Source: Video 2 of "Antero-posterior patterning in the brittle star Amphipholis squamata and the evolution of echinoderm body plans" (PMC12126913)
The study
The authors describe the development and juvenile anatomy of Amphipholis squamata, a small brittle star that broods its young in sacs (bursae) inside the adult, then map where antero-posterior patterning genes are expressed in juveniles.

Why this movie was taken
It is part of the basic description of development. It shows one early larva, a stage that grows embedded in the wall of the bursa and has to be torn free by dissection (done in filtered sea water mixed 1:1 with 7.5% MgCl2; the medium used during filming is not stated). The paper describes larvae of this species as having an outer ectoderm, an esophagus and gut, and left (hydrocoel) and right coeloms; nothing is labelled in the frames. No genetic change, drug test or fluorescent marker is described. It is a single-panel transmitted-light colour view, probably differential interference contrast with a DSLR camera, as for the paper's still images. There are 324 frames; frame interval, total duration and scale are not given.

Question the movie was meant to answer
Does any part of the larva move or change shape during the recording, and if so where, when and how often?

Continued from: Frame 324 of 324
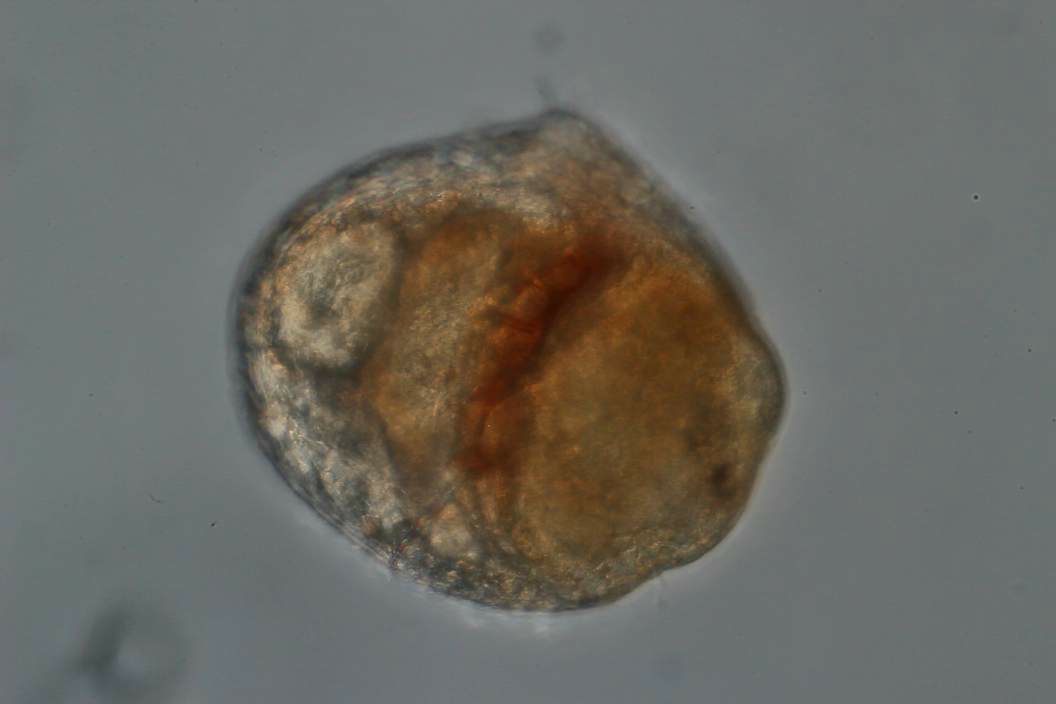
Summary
This brooded larva grows embedded in the bursal wall. Its ectoderm encloses pigmented, gut-like tissue and a pale, thick-walled sac, probably esophagus or a coelom. The sac rests for long periods and moves twice. Contractile cells in or around its wall are the likeliest cause, because growth would not reverse like this and cilia would not normally reshape a thick wall.

The sac is at rest until frame 129. A small twitch begins at 130, peaks near 135 and is almost over by 142: its inner border and the ectoderm beside it shift by about 2% of the sac's length, and its length does not change. It then rests until 260. A much stronger contraction begins at 261 and peaks near 269, when the long axis has shortened by about a quarter. The ectoderm bulges outward, and the tan tissue, red-brown band and, faintly, the yellow-brown mass are pushed away from the sac. The wall re-forms a rounded ring at 271, and the sac lengthens from 272, about halfway back by 277 to 279. It is still creeping toward rest at 324, at about 97% of its length. No contents visibly pass between compartments, and the larva never swims or rotates.

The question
Yes: the pale sac beneath the ectoderm at one end moves, displacing its neighbours passively. It moves twice in 324 frames, with onsets near 130 and 261. The first is a slight twitch; the second is an end-to-end shortening with rounding, perhaps with some rolling through focus. Frames 1, 124 and 256 show rest, 130 to 142 the first twitch, 261 to 269 the second contraction and 271 to 324 its recovery.

The movie answers whether, where and when clearly. How often is answered only as a count: the onsets lie about 130 frames apart, but a single interval cannot establish a rhythm, and real time is unknown.

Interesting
1. The two events differ greatly in strength and form. The second shortens the sac and moves much of the body; the first does neither. The sac may produce graded contractions, or separate muscles may act on it. The difference is certain, its cause is not. Longer timed recordings at several depths, with phalloidin and muscle-myosin staining, could test this.

2. The second contraction is quick and its recovery slow: about eight frames to shorten, roughly ten more to regain half of the loss, and a tail that outlasts the movie. Active shortening followed by passive recoil and refilling would give this, and so would muscle that lets go in stages; tilt through focus may add to it. My confidence in the asymmetry is high, in its cause low. Fast volumetric imaging with tracer particles in the cavity would measure volume and flow.

3. The sac moves despite dissection in magnesium, the most frequently cited echinoderm anesthetic (PMC13761573), and while no other organ clearly contracts. Contractility may therefore arise early here, perhaps for swallowing or moving coelomic fluid. In sea urchin larvae the swallowing muscle comes from cells of the coelomic pouches (PMC4175510), so the two readings are closely related. Movement is clear, its function is a guess. Filming in plain sea water and then with magnesium, tracing the sac's connections in serial sections, and offering fluorescent particles would help.

